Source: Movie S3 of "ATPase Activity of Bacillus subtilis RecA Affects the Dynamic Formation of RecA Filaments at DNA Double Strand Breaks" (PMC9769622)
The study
RecA is the central recombinase in bacterial DNA repair. The authors change one lysine in its ATP-binding (Walker A) motif and compare wild-type and mutant RecA in vitro and in living B. subtilis cells, with and without an induced DNA double-strand break.

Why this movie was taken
It is one of three matching movies (wild type, K70A, K70R). This one shows RecA K70R, a substitution designed to allow ATP binding but prevent ATP hydrolysis, fused to sfGFP (false-coloured green) and expressed from the recA locus; an untagged wild-type recA copy is under a xylose promoter. Cells were grown with xylose; the related figure says 0.5% xylose for 30 min was used to induce the HO endonuclease, which cuts the chromosome near the replication origin. Live cells on agarose, structured illumination microscopy, z-stacks projected into one image; single green channel, one panel. 10 frames, every 20 s, clock 0 to 180 s. The caption gives a 2 µm scale bar, but none is visible in the first and last frames.

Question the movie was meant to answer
How is RecA K70R-sfGFP distributed in the cells, and does its distribution or intensity change over about 3 min?

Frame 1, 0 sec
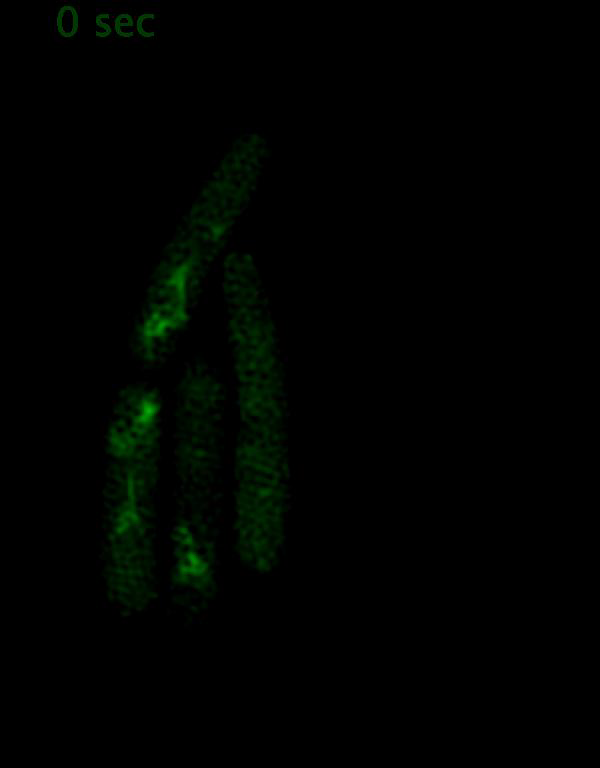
RecA in these *Bacillus subtilis* cells is already split between two pools: free protein spread through the cytoplasm and dense local assemblies. In three of the four rods RecA K70R-sfGFP is concentrated in assemblies. One has a bright, irregular patch near one pole that continues into a short thread along the cell. Another has a bright polar cluster and, separated from it by a stretch of cytoplasm, a thin lengthwise thread joining a fainter patch just beyond mid-cell. A third has an irregular patch near a pole with a weaker arm reaching toward mid-cell. The fourth rod holds only diffuse protein; its fine mesh and stripes are probably SIM reconstruction texture.

Normally, nucleases resect a double-strand break to single-stranded DNA, and ATP-bound RecA polymerises on it, searches for the homologous copy and pairs with it. For *E. coli* RecA, filament assembly does not need ATP hydrolysis but disassembly does (PMC546331). In *B. subtilis*, RecA goes from diffuse or spot-like to threads after DNA damage (PMC7031210). K70R should bind ATP without hydrolysing it, so the movie asks whether its assemblies still remodel within three minutes.

The assemblies may be filaments on DNA at HO cuts, but neither DNA nor break is labelled, so DNA-free storage clusters, known near *E. coli* poles (PMC6363387), or aggregates remain possible. Untagged wild-type RecA, induced by the same xylose, may co-assemble unseen and supply some turnover.

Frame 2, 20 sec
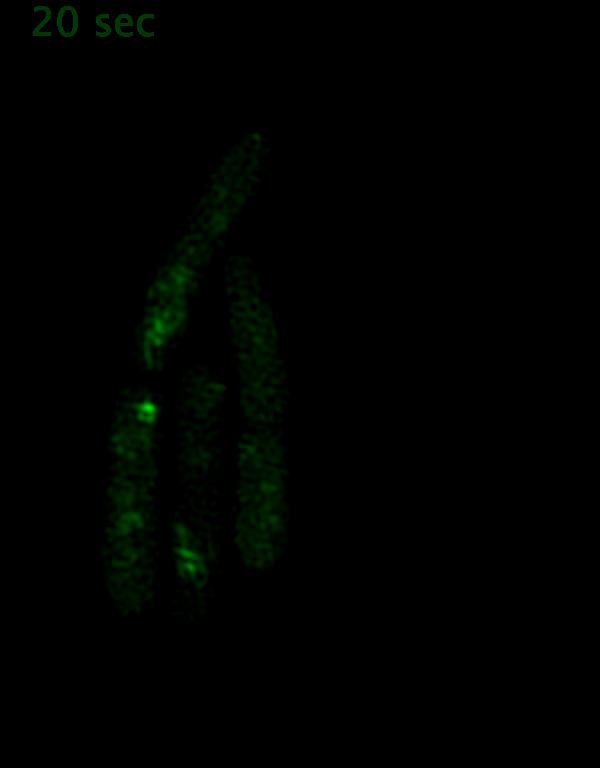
RecA K70R keeps its assemblies at the same sites but rearranges protein within them in 20 s. In the cell with the polar cluster, the spread-out polar signal has tightened into one compact focus that is brighter although the diffuse pool of all four cells looks about a third dimmer, so the concentration is probably real. The thin thread can no longer be made out, though a weak patch just beyond mid-cell remains. In the angled cell, the short thread has blurred into a broader patch, with a thin strand now reaching toward the nearby pole. The third cell's patch stays near its pole with an altered outline and still sends a weaker arm toward mid-cell. The fourth cell remains diffuse, apart from a dim, narrowed band near mid-cell that may be a division site.

Fixed sites with changing shape would suit filaments tethered to DNA, or a cluster held at the pole, whose loose parts bend, bundle or detach. Loss of the thread need not mean disassembly driven by ATP hydrolysis: it had met the mid-cell patch rather than the focus, so it may have folded into that patch, dissociated passively, left the resolved plane or turned over through co-assembled wild-type RecA. One interval cannot separate these, and movement during SIM acquisition can distort fine strands and the focus's hollow look.

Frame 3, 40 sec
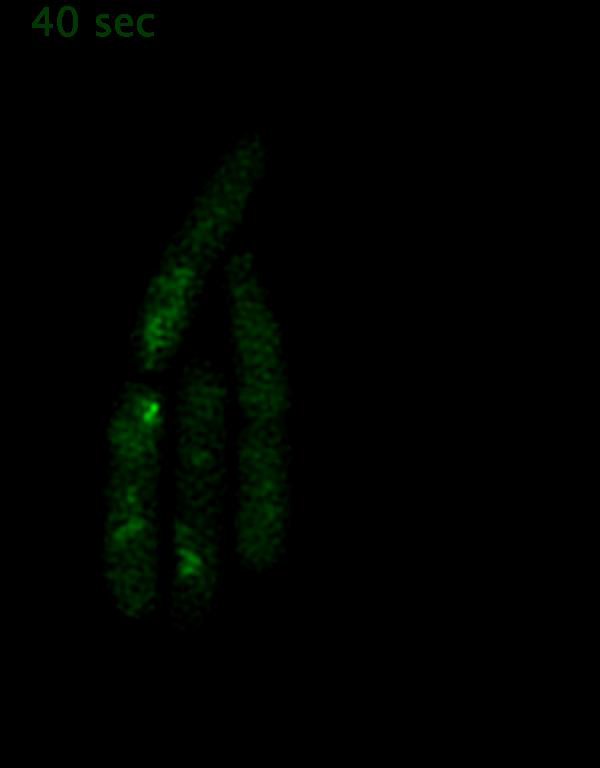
RecA K70R holds its main assemblies in place for a second interval while their fine structure keeps changing, so their positions look more stable than their shapes. In the cell with the polar focus, the focus stays at the pole but is now a short, slanted, two-lobed body. The weak patch beyond mid-cell stands out as a short oblique band, and a small spot beside it lies where the thread ran at 0 s, so part of that thread may have survived. No thread links the two sites. The second site therefore does not need a visible thread, and may have its own anchor, perhaps another DNA region or nucleoid edge. Its brightening is no sign of recruitment, because the diffuse pool brightens by at least as much in all four cells.

The third cell's patch has lost its looped outline but not its position or its arm toward mid-cell; a faint mid-cell spot there is barely above background. In the angled cell the polar strand is no longer a separate thin line, yet signal still reaches toward that pole from the broad patch, so it may have merged with neighbouring strands. The fourth cell is still diffuse. None of this requires ATP hydrolysis: tethered filaments could flex or exchange passively.

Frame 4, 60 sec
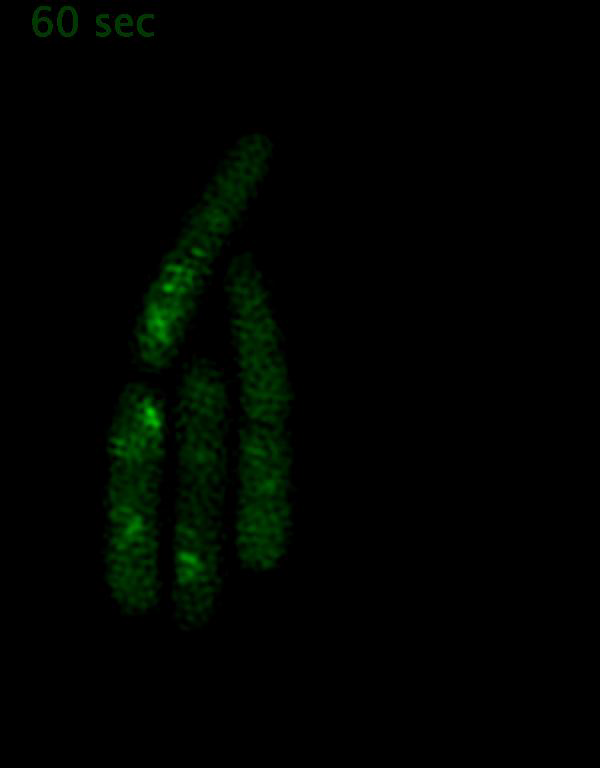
RecA K70R still occupies the same sites after a minute, which strengthens the case for anchored assemblies whose contents are flexible. In the cell with the polar focus, the two-lobed body now slants the opposite way. A short bundle turning about a fixed attachment could do this, as could strands repacking. The body stands out less from the cytoplasm, but not because it has dimmed: its own peak is unchanged while the diffuse signal rises by half or more in all four cells, the purely diffuse one included. That shared rise is probably a change in focus or display, so it gives no evidence that RecA left the assembly for the free pool.

Its second assembly has shortened from an oblique band to a compact patch and the neighbouring spot is gone, but the site persists without a thread, as a separate anchor would predict. The third cell keeps its patch near the pole, now a shorter bar, and its arm toward mid-cell is weaker. In the angled cell, the broad patch looks split into a polar part and a more striped, spotted part; the regular stripes there and in the other cells are probably reconstruction texture, so a real split is uncertain. The fourth cell remains essentially diffuse.

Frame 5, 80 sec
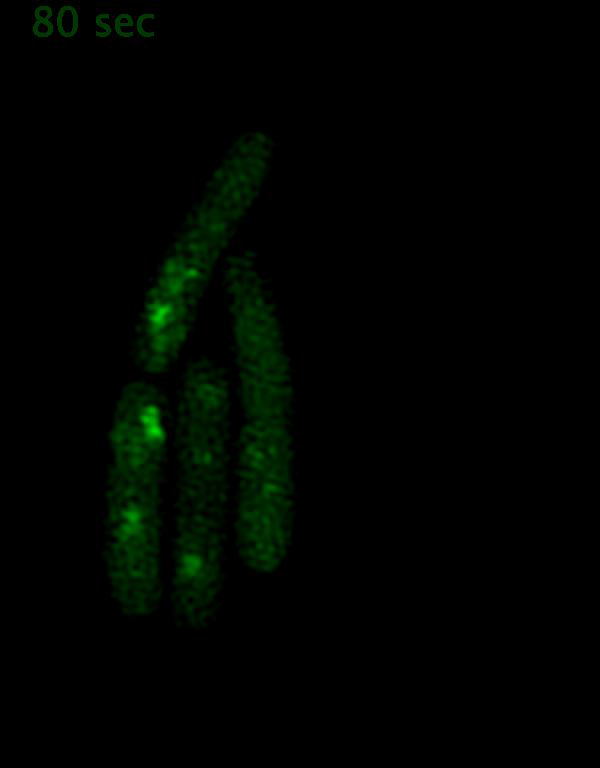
RecA K70R's polar assembly lengthens away from its pole. The lobed body is about 40% longer than at 60 s, and its brightest part is now the lobe farther from the pole, inward by some 8% of the cell's length, while the cell outline stays put. Its peak is also a little brighter although the diffuse pool has hardly changed, so more RecA is concentrated there or the bundle is better focused. Polymerisation, sliding of strands or an opening bundle could each extend it. It keeps roughly the slant it had at 60 s, so there is no sign of steady turning.

In the angled cell, RecA K70R that was spread through the broad patch now looks concentrated in a compact focus, with weaker signal and a small spot toward mid-cell. The regular stripes there have gone, which supports reading them, and the apparent split, as reconstruction texture. The third cell's patch is rounder and slightly weaker, and the arm that reached from it toward mid-cell since 0 s has faded into the cytoplasm, retracted, released or out of focus. Not every assembly therefore gained. The second patch beyond mid-cell persists, and the fourth cell remains diffuse. Local compaction is plausible, but net RecA recruitment is not established.

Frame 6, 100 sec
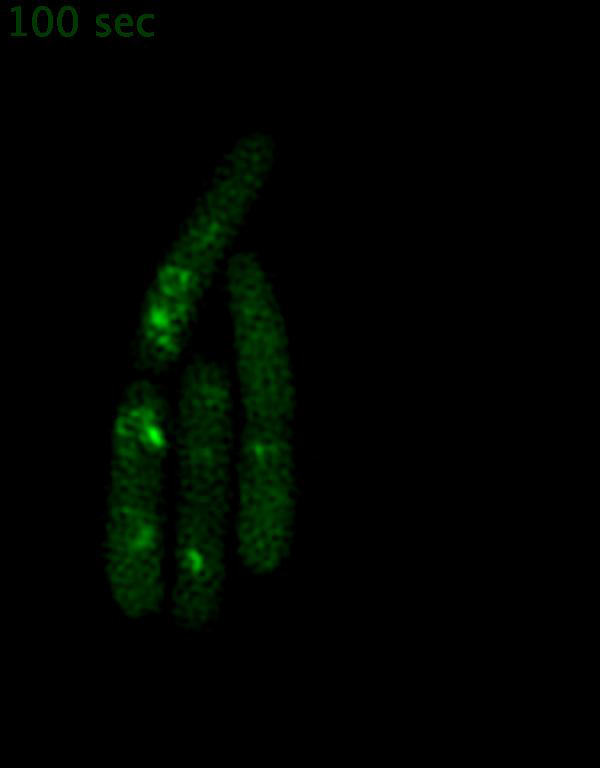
RecA K70R assemblies keep their neighbourhoods but change form in three cells at once. In the cell with the polar focus, the lobed body becomes one compact, bright oval where its lobe farther from the pole had been, while weaker signal arches from it across the cell. Part of a bundle may have opened out or flexed while the rest stayed packed. Its second assembly is broader, fainter and farther from the pole focus, by about a tenth of the cell's length. Both assemblies have thus shifted the same way within two intervals inside an unmoved outline, so any anchor must itself move, as a DNA site could.

The third cell's rounded patch has resolved into a brighter, short curved rod, suggesting that at least this assembly is filament-like. Turning or better focus could reveal that shape without new RecA arriving. In the angled cell, the focus persists beside a weak ring-like signal, possibly a looped bundle or reconstruction texture. The fourth cell has a faint spot near mid-cell, too weak to call assembly yet. Flexible reshaping remains better supported than net growth or loss.

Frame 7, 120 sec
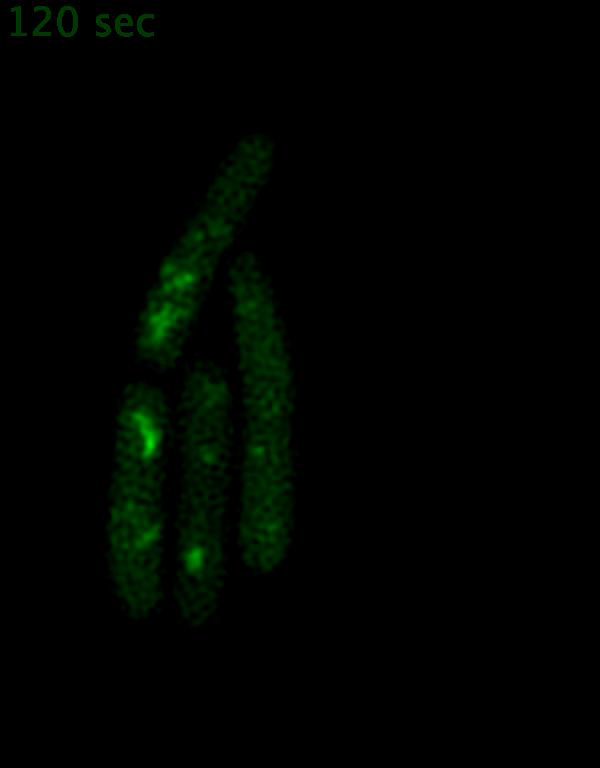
RecA K70R in the cell with the polar focus now forms one continuous curved bundle, which favours a flexible filament bundle over a rigid aggregate. The compact oval and the weak arch crossing the cell have given way to a bent thread running mostly lengthwise through the same region. The packed part may have unfolded, or loose strands may have joined it; sliding or new polymerisation would look similar. Its second assembly is again a faint oblique band, so that site can recover an earlier shape.

Change goes the other way elsewhere: the third cell's curved rod is a compact patch again, while the angled cell's focus has spread into a dimmer, branched patch and its ring-like signal is gone, so a stable loop is unlikely. These opposite changes argue against a shared trend of assembly or loss, though focus could contribute. The fourth cell's weak mid-cell spot persists, making a small assembly there somewhat more credible. Such flexing needs no ATP hydrolysis by K70R.

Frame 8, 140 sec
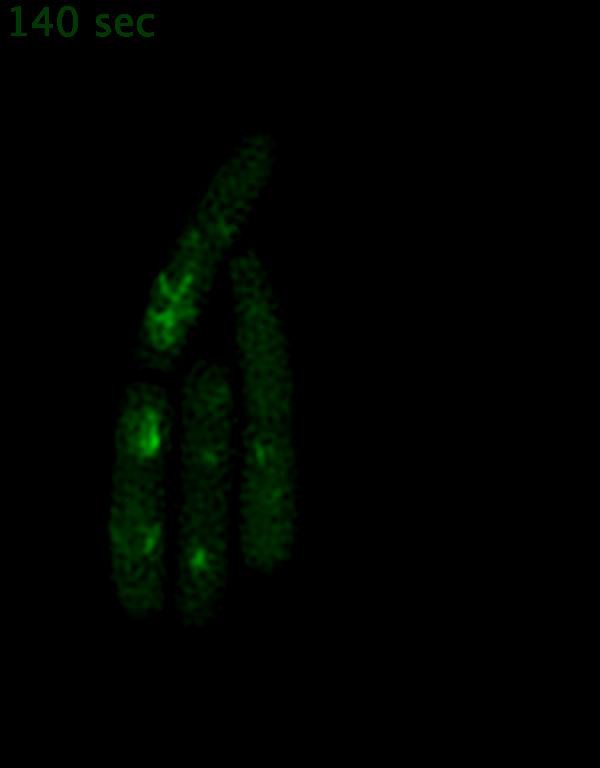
RecA K70R in the angled cell now looks like several connected strands rather than one solid patch: two arms form a V toward mid-cell and join a crossbar and a loop-like outline nearer the pole. The same region held the dimmer branched patch, so existing bundles have probably spread apart or come into focus. Strands at different depths can appear joined in a projection, and reconstruction may sharpen the mesh, so its exact connections are unsafe.

In the cell with the polar focus, the bent thread has become a straighter, lengthwise bundle with hazier signal beside it, as if part had straightened while other strands loosened or left focus. Its second assembly also lies more lengthwise. The third cell's patch stays put. The fourth cell's weak spot, present since 100 s, is now a short streak near mid-cell, so calling this cell purely diffuse no longer fits: it probably carries a small assembly. Anchored, flexible filaments remain the best reading, without requiring K70R to hydrolyse ATP.

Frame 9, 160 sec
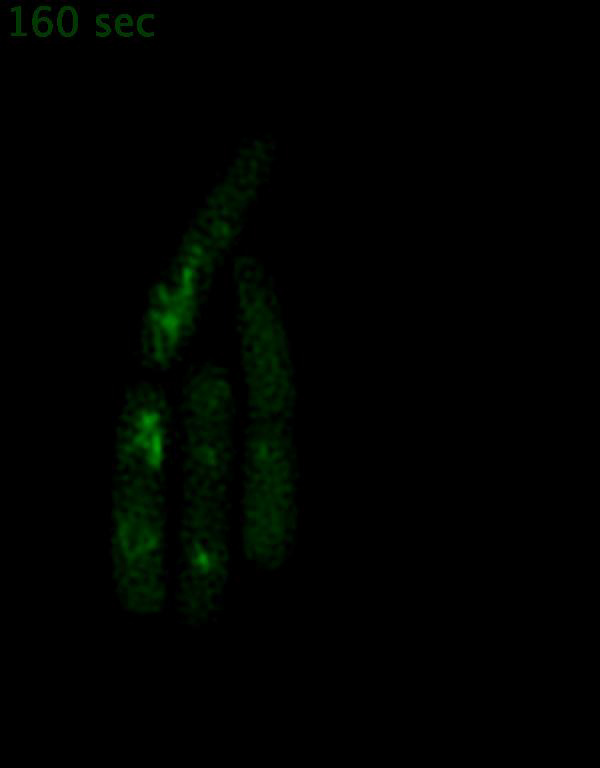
RecA K70R keeps rearranging as strands within its fixed regions, most clearly in the angled cell. There the V and loop-like outline have given way to a dense node, with one arm now a longer, stepped strand along the cell side toward mid-cell and the other arm only faint. Existing filaments could have slid, straightened or come into focus; growth by polymerisation is possible but unproven. Fine parallel stripes on the pole side are probably reconstruction texture, and the loop was not a stable structure.

In the cell with the polar focus, the straight bundle now looks like a patch nearer the pole joined to a lengthwise bar, as though its strands had partly separated. Its second assembly has spread into a broad, weak mesh, and the fourth cell's streak is again a faint spot at the same place, so that small assembly remains tentative. The third cell's patch persists. Most assemblies look dimmer, but the diffuse pool falls too, by roughly a fifth in the fourth cell and to a varying extent in the others. The dimming is therefore mainly a field-wide change, and it is no evidence that RecA K70R is leaving its assemblies.

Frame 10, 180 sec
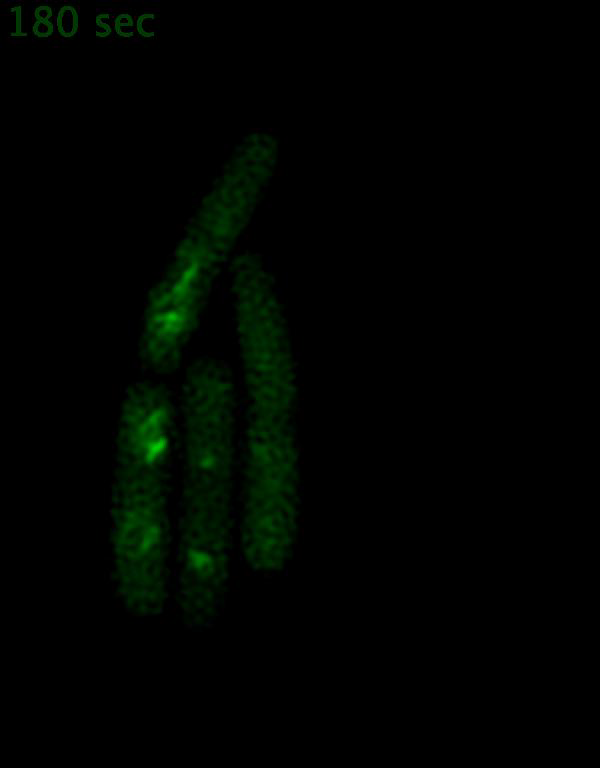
RecA K70R still concentrates in the same three cells after three minutes, but not all of it stays where it began. In the cell with the polar focus, the patch and lengthwise bar have become a bright, short oblique bundle with a fainter strand toward the pole, as if the strands had turned or repacked. That bundle now lies about a quarter of the cell's length from the pole, against a tenth at 0 s. The second assembly, condensed from a weak mesh into an oblique streak, has also ended farther from that pole. Its brightening is no more than that of the diffuse pool in all four cells, so it shows repacking rather than recruitment. The angled cell keeps its dense node, while the stepped strand looks smoother and straighter.

The third cell's faint mid-cell spot, seen at this site before, is now distinct, possibly a small second assembly. Its patch near the pole is broader but stands out far less from the cytoplasm than at 0 s. The fourth cell's spot has nearly merged with the diffuse pool, weakening the case for an assembly there.

Overall, RecA K70R shows persistent, changing assemblies, without net growth; only the third cell hints at partial release. Slow disassembly without ATP hydrolysis would fit the other two, but this movie alone cannot show it: wild-type RecA is also present, and three minutes may be too short.

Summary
RecA normally polymerises with ATP on single-stranded DNA at a break, searches for the homologous copy, and is released with help from ATP hydrolysis. K70R is designed to bind ATP without hydrolysing it. At 0 s, three of four cells concentrate RecA K70R in patches or threads over a diffuse pool, while the fourth is diffuse. The polar cell's thread is lost by 20 s. Its bright assembly is a small focus at 40 s, lengthens inward by 80 s, and is an oval with a weak arch at 100 s, a curved bundle at 120 s and an oblique bundle at 180 s. The angled cell's patch becomes a focus with a ring-like signal at 100 s, a V of strands at 140 s and a node with a strand at 180 s. The third cell's patch loses its arm toward mid-cell by 80 s. Flexible filaments on DNA probably explain this: in *B. subtilis* taking up DNA, RecA threads change shape every minute (PMC2727465). But DNA is unlabelled, and focus or SIM reconstruction could alter fine shapes.

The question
Partly answered. RecA K70R-sfGFP is uneven both within and between cells: three cells hold bright assemblies in every frame, whereas the fourth stays mostly diffuse, with a faint mid-cell spot that is its strongest feature from 100 s. Local distribution changes between frames, so the assemblies are not frozen. Overall brightness does change, but together: the diffuse signal of all four cells falls at 20 s, rises about 2.7-fold by 100 s in the fourth cell and falls and recovers again, so this is imaging or display rather than RecA level, and it is not simple bleaching. At 0 and 160 s, when the fourth cell is equally bright, the polar cell's assembly stands out as much as before and the angled cell's somewhat more; only the third cell's loses contrast. The matching wild-type movie also shows lasting assemblies that reshape between frames, so remodelling on this scale does not by itself distinguish K70R. Untagged wild-type RecA and the lack of an uncut control leave the effect of blocking hydrolysis open.

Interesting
1. Both assemblies of the polar cell move away from the same pole: the bright one from about 11% to 27% of the cell's length, mostly after 60 s, and the second from about 57% to 69%, mostly between 80 and 100 s. The outline and the neighbouring cell's patch stay put. Displacement is fairly sure, cause unsure: DNA carrying both could shift, or each bundle could extend and repack. In *E. coli*, RecA filaments at breaks remodel within tens of seconds, and ATP hydrolysis was proposed to drive their extension (PMC8443446), so movement of K70R would be informative. Tracking RecA with a labelled origin-proximal locus would test it.

2. The third cell may release RecA K70R. Between 0 and 160 s the patch's excess over the rest of that cell falls to about a third, while the rest of the cell brightens about 1.6-fold and the fourth cell does not. Passive or wild-type-assisted dissociation would fit, but so would a change of focus in that cell; confidence is low to moderate. Its mid-cell spot is no late arrival: it is the strongest feature outside the patch in nearly every frame, and merely clearest at 180 s. Longer imaging with a constant reference signal, with and without wild-type RecA, would help.

3. The fourth cell has similar diffuse signal but no lasting bright assembly. It may lack a cut, or have a different repair stage or wild-type RecA level. Its faint spot lies beside a dim, narrowed band near mid-cell, perhaps a division site. The difference is clear, its cause a guess. A break-site reporter, membrane stain and differently tagged wild-type RecA, with uncut controls, would separate these.

